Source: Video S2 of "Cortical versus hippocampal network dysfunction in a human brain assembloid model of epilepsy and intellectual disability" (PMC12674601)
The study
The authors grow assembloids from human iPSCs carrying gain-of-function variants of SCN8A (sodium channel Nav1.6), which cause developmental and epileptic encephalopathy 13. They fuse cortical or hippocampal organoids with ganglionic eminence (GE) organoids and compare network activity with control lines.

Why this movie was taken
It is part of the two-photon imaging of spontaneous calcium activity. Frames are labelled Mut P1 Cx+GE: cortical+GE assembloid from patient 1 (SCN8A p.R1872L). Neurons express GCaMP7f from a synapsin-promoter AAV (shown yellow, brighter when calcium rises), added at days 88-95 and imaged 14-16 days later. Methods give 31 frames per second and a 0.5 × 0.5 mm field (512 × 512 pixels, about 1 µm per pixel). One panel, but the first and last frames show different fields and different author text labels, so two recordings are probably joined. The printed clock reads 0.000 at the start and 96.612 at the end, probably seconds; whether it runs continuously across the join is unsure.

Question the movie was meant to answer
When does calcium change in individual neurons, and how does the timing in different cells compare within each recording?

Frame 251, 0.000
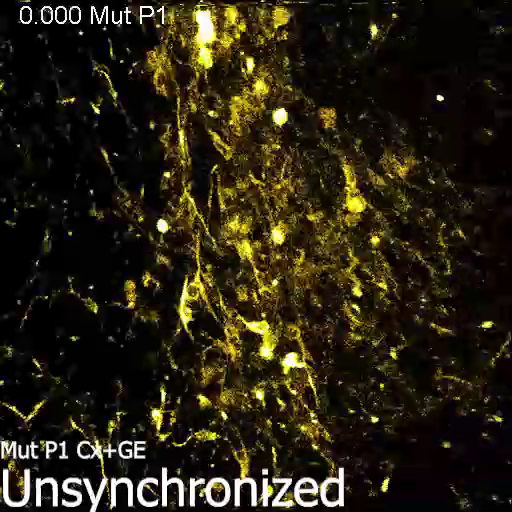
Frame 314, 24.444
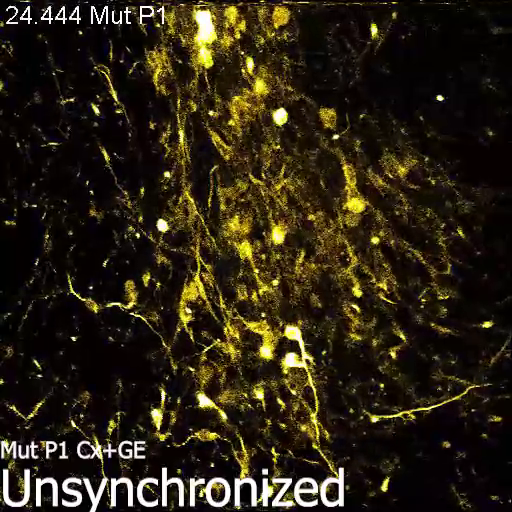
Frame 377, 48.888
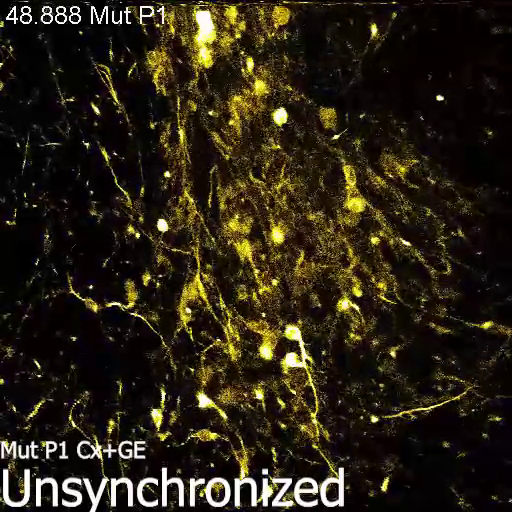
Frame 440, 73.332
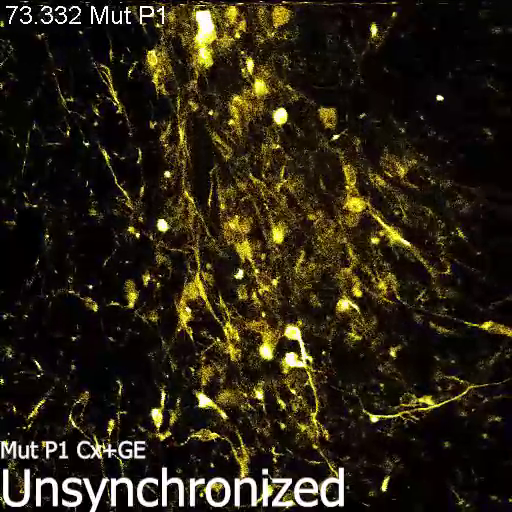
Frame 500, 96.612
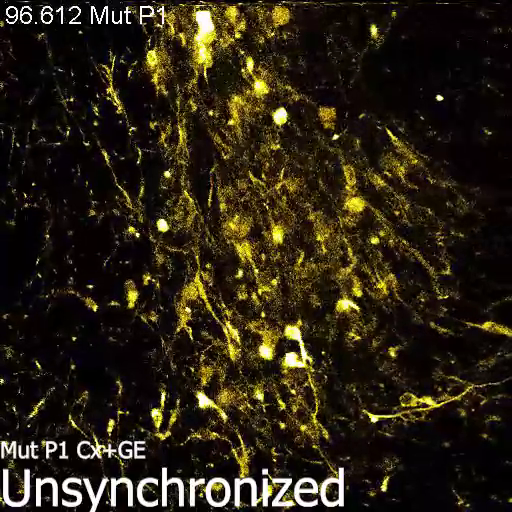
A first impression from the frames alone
The unsynchronized tissue differs in waveform as well as timing: cells latch on for tens of seconds. Seen: participants in the first recording rise and recover within several seconds. In the second, the winding neurite stays lit from about 2 to 53 s, the lower soma from about 4 s to the end, the strand-edge soma from 43.5 s to the end, and the far-edge cell from about 69 s to the end. The strand group at 53 s shows that short transients also occur here, so the sensor can report recovery. Established: GCaMP7f decays far faster than this, and gain-of-function Nav1.6 variants can raise persistent sodium current. Inference: these cells may enter plateau depolarization, long bursting or depolarization block, and such latched cells could be poor relays, which might itself prevent shared bursts. Saturation, poor calcium clearance or cell stress are alternatives.

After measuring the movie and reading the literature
Some cells stay lit, in controls too
In one mutant brain-tissue recording several cells brighten and stay bright for roughly 30 to 90 seconds instead of flashing; similar states occur in gene-corrected controls, so the mutation is not required, but whether it makes them more frequent, and what causes them, cannot be told from these movies.

What cannot be tested comes first: no movie has tetrodotoxin, a sodium-current blocker or voltage recording, and there is one field per condition. Cause and mechanism are therefore open.

The observation holds. In the first recording neurons join five shared flashes of several seconds. In the second, four of the five structures named by the reader hold a high signal for tens of seconds: a winding neurite from 3 to 57 s, the upper soma of a lower pair from the first seconds to the end, a strand-edge soma that jumps fourfold in about one second at 43.5 s and stays up, and a spindle cell from about 52 to 85 s. The far-edge cell is a slow ramp. Complete clipping, lateral drift and a field-wide focus jump at 43.5 s do not explain this. The earliest onsets fall in a period when 3.5% of tissue pixels brighten and none dim, so settling there is possible. The clock agrees with the authors' protocol.

One detector was run on all movies. Events of 15 s or more were the longest event in 9 of 17 regions in the second recording and 0 of 40 in the first. Only one of the nine is a cell the reader named, and three of twelve hits checked by eye in other movies were weak or ramps, so the counts are rough.

Controls have the same kind of event. Five of nine control sites checked by eye hold for about 45 s or more, including a cortical neurite lit from 32 s to beyond 190 s and a hippocampal structure lit for over 150 s. The mutation is thus not required. Against a simple genotype-free reading, P1 mutant fields have higher fractions than P1 isogenic controls in both tissues: 9/17 against 7/54, and 12/64 against 9/283. P2 mutant fields do not follow (5/76, 0/42). With one field per condition this neither shows nor excludes an effect on frequency.

Plateaus are rarer in synchronized fields (2/214 against 35/482), but shared bursts dominate detection there, and nothing tests whether latched cells block synchrony.

Two of five traced structures light progressively: a neurite from its middle outward at roughly 10 um/s, and a spindle whose tip leads by about 8 s. The others rise nearly at once. Slow calcium spread, or a process moving into focus, may explain the former.

The paper reports co-activity and synchronized amplitude, not event duration. Supplement figure pages were not viewed. The nearest opened paper describes plateaus of 200-500 ms in culture; only the duration and setting are new.

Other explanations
1. Mutation-raised persistent sodium current giving plateaus, long bursting or depolarization block (about 20%, as an effect on frequency). For: P1 mutant exceeds P1 control in both tissues (21/81 against 16/337 pooled non-synchronized); raised persistent sodium current is stated for these variants. Against: plateaus of similar or longer duration in control; few in P2; no voltage data.
2. Slow intracellular calcium spread (15-20% for some structures). For: lower-right neurite lights from its middle at about 7 s outward, 50 um one way by 12.4 s and 70 um the other way by about 14.7 s (about 9-10 um/s); spindle tip leads its body by about 8 s. Against as a general account: winding neurite, lower-pair process and edge soma rise along their length within about 1-1.5 s. n = 2 of 5 traced structures.
3. Local axial movement (about 10% overall, higher for the far-edge ramp and travelling neurite, where a curved process entering focus would mimic spread). Against: small lateral shift and little field-wide change at 43.5 s.
4. Clipping or video coding (about 5%); amplitudes are not quantitative.
5. Cell stress: possible for states that do not recover; imaging was without O2/CO2 perfusion. Untested.
6. Latched cells prevent shared bursts: no causal test. Plateaus are rarer in synchronized fields (2/214 against 35/482), but a shared burst also dominates the detector there.

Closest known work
PMC11452489 (opened by passages) is nearest: calcium signals in spontaneously active cultured neurons reflect plateau depolarizations. Same: sustained depolarization as a calcium source. Different: plateaus of 200-500 ms in culture, with patch recording. Left as new: only the duration (tens of seconds) and the setting (SCN8A and isogenic assembloids), without electrical proof.
PMC6739638 (opened by passages): organoid-derived networks with synchronized and non-synchronized fields; no plateau duration in passages read.
PMC13054417 (opened by passages): protocol for these assembloids; 2500 frames in about 96.5 s, reduced tenfold, matches the clock.
Not opened, abstracts only: PMC13099384 (CACNA1D iPSC neurons), PMC4877528 and PMC8761895 (reviews of developing cortex). Searches cover titles and abstracts only.

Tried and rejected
Complete clipping, lateral drift, a field-wide focus jump at 43.5 s and a wrong clock do not explain the plateaus. Not rejected: settling at 0-8 s, local axial motion, compressed display range. Detector check: it finds the visible shared bursts in several movies, but by eye three of 12 hits were weak or ramps (358,322 in S5; 203,207 in S3; 253,246 in S4), so its counts include false positives; it also misses slow or early onsets. Counts pool non-independent ROIs and windows; no significance test was made.

